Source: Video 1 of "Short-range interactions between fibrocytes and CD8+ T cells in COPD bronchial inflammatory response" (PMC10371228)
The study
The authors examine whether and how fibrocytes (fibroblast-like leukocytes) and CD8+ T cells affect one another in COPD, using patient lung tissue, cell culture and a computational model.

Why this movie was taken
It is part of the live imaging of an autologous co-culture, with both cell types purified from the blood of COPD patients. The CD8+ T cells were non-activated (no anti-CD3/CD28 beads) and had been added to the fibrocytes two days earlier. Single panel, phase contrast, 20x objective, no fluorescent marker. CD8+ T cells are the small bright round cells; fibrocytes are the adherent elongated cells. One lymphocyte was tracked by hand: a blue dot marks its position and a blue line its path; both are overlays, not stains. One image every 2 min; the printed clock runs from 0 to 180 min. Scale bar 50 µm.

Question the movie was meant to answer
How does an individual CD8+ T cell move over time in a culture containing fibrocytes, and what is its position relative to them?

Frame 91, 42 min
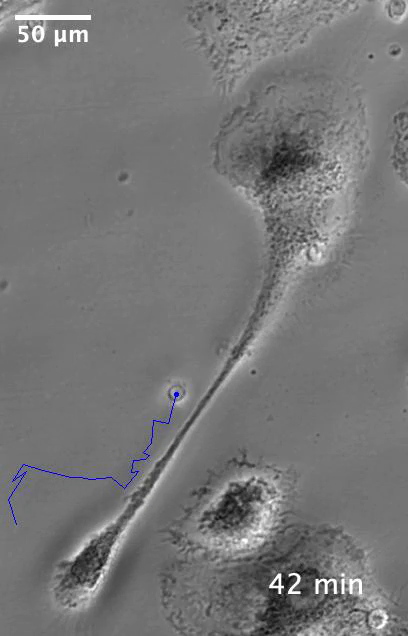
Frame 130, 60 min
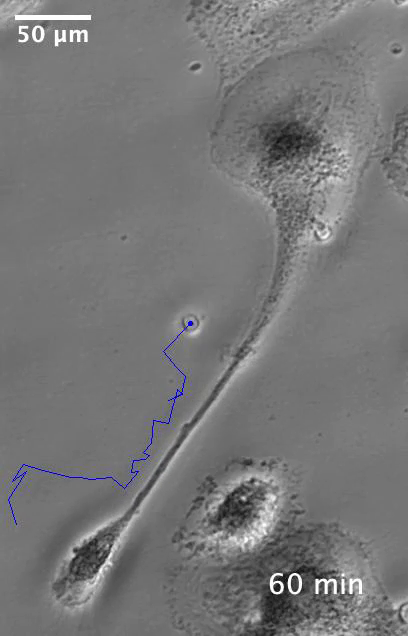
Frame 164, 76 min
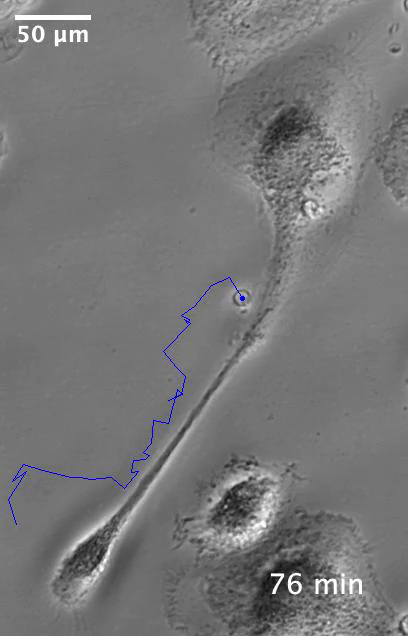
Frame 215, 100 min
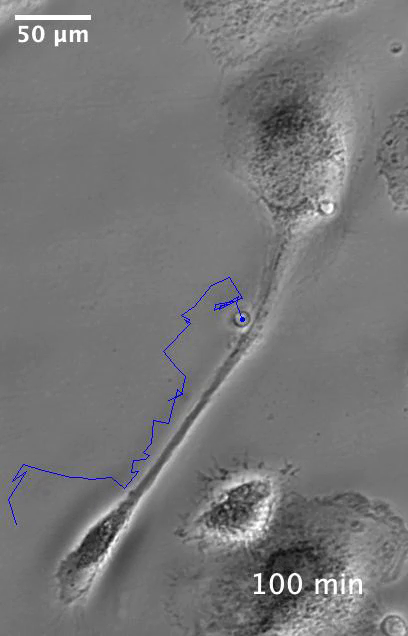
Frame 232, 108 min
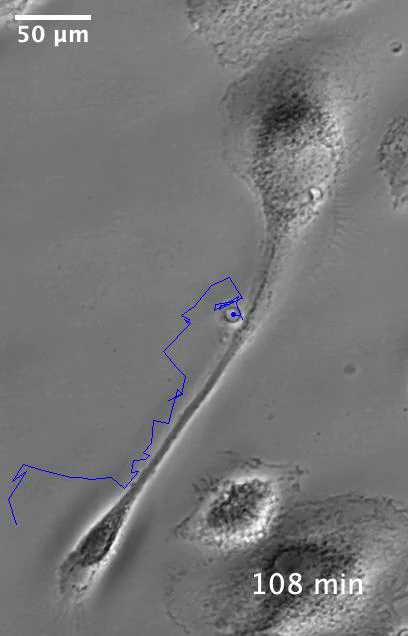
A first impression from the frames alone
Flank lymphocyte stays at one pole of the nucleus-like oval, then moves onto or into it: possible cell-in-cell event. Seen: the flank cell starts at the fibrocyte margin and ends well inside the outline. From about 46-50 min it sits at the same pole of a granule-free oval and keeps that place while the oval and the fibrocyte body move. Between about 164 and 180 min it closes the gap and overlaps the oval. Its look changes too: a bright crescent early on, a double-contoured ring around 118-128 min, then a compact bright body with a dark edge at the end. Known: monocyte-derived cells can engulf other cells, and lymphocytes can enter or pass under other cells (emperipolesis). Inference: the T cell could be taken up live, engulfed as a dying cell, held in a membrane pocket, or simply crawling above or below the nucleus. The notes mainly treated it as surface crawling or carriage. Uptake would be a different kind of fibrocyte-CD8 interaction from brief contact.

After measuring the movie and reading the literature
T cell rides a fibrocyte, uptake not shown
One small round cell, probably a T cell, stays with one fibrocyte for three hours, keeps shifting about, and in the last six minutes overlaps the pale nucleus-like oval; nothing in the images shows that it has been swallowed.

Whether the cell is above, below or inside the fibrocyte cannot be tested here: there is one focal plane, no dye and one event (1 cell, 1 movie). What follows is limited to that cell.

A small bright round cell, by context a CD8+ T cell, stays with the central fibrocyte from 0 to 180 min. I marked it in all 91 distinct images; drift and repeated frames do not explain its motion.

The positional part holds. From about 46 min a pale oval with dark spots, probably the fibrocyte nucleus, lies above the cell. The cell keeps to its lower pole, 16-24 µm from its centre at 13 of 13 time points from 60 to 172 min, and about 10 µm at 178-180 min (centres by eye). Overlap occupies only the last 4 of 91 images. It begins with a 5.1 µm step, a length reached by 8 of 90 steps. The "margin" start is weak, because the thin lamella spreads beyond the cell by about 40 min and then withdraws.

The one-way change of look does not hold. Ring, crescent and compact forms alternate, with compact bodies also at 12-18 and 98 min. Taken singly, core brightness, bright area and dark area in the last window are ordinary (equalled or passed in 24, 25 and 17 of 88 windows, itself included). One result goes the other way: no other window reaches both its core brightness and its dark area, and three of the last four profiles match earlier images less well than the median image does, though within the 90th percentile. A focus change could add to this. I saw no fragmentation, closing cup or clear vacuole.

The cell steps about 2.7-3.0 µm per 2 min against 0.9 µm for nearby granules, which fits self-propelled motion, but marking error makes this weak. I favour a live cell on the fibrocyte surface (about 70%), over crawling beneath (about 13%) and live uptake (about 10%). Height, viability, identity and mechanism are untested.

The source paper plots contacts over 32 min as a class; Fig. 3C shows this field but stops at 140 min, and no uptake is mentioned in the passages read. The nearest other paper shows CD8+ T cells crawling over, under and around an anchor on astrocytes. Uptake of T cells by hepatocytes needed z-stacks and dye exclusion to prove, and spared CD8+ cells. Six searches found no T cell inside a fibrocyte. The other movie opened is a simulation, so repetition cannot be tested.

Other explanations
1. Crawling beneath the fibrocyte (about 13%). For: CD8+ T cells pass under astrocytes. Against: cells under others usually look flat and phase-dark (general knowledge); this one stays bright.
2. Live uptake, emperipolesis or a membrane pocket (about 10%). For: inside the outline at the end, pale rim at 178 min, and bright core with dark rim together only in the last window. Against: no visible closing cup or vacuole, similar compact bodies at 12-18 and 98 min near the edge, only 4 images of overlap.
3. Dying cell being engulfed (about 4%). For: more CD8+ death in direct non-activated co-culture after 6 days. Against: bright area is in its usual range, no fragmentation seen, and it still steps up to 5 µm per 2 min late in the movie.
4. Not a T cell (about 3%). For: no marker. Against: size, form and continual shape change.
5. Drift, repeated-frame or splice artefact for the overlap: rejected. A focus change contributing to the late look was not tested and is not excluded.

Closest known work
Nearest, passages read: PMC8100528, human CD8+ T cells on astrocytes in time-lapse with z-stacks: crawling on top, gliding beneath, oscillating round an anchor, or round and stable. Same range of behaviour; partner cell differs and height was resolved there.
PMC10371228 (source, passages read): long fibrocyte-CD8 contacts over 32 min plotted as a class; this cell and its overlap with the oval are not described.
PMC7057271 (passages read): hepatocytes engulf live CD4+ but not CD8+ T cells, proved with dye exclusion and z-stacks.
PMC6991671 (abstract; opened, terms returned references only): CD8+ emperipolesis in biliary cholangitis tissue.
PMC6494422 (abstract only): neutrophils in megakaryocytes.
Left as new: one unlabelled instance of a probable T cell overlapping a fibrocyte nucleus. No paper on T cells inside fibrocytes appeared in six searches, which is a limited search.

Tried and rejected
Automatic outline for depth: included halo and neighbours, discarded; no valid edge distance was obtained. Automatic blue-dot tracking: 23 of 91 points, not used. Granule coupling as a test of internalisation: per-axis correlations -0.33 to 0.44, inconsistent, and no known internalised cell to validate it. Tracked cell and lower-right round cell as controls: covered by overlay, or in and out of view. My first statement that the late profile closely matches 98-108 min was true of averages only; single-image matching is looser. Death signs: none seen.

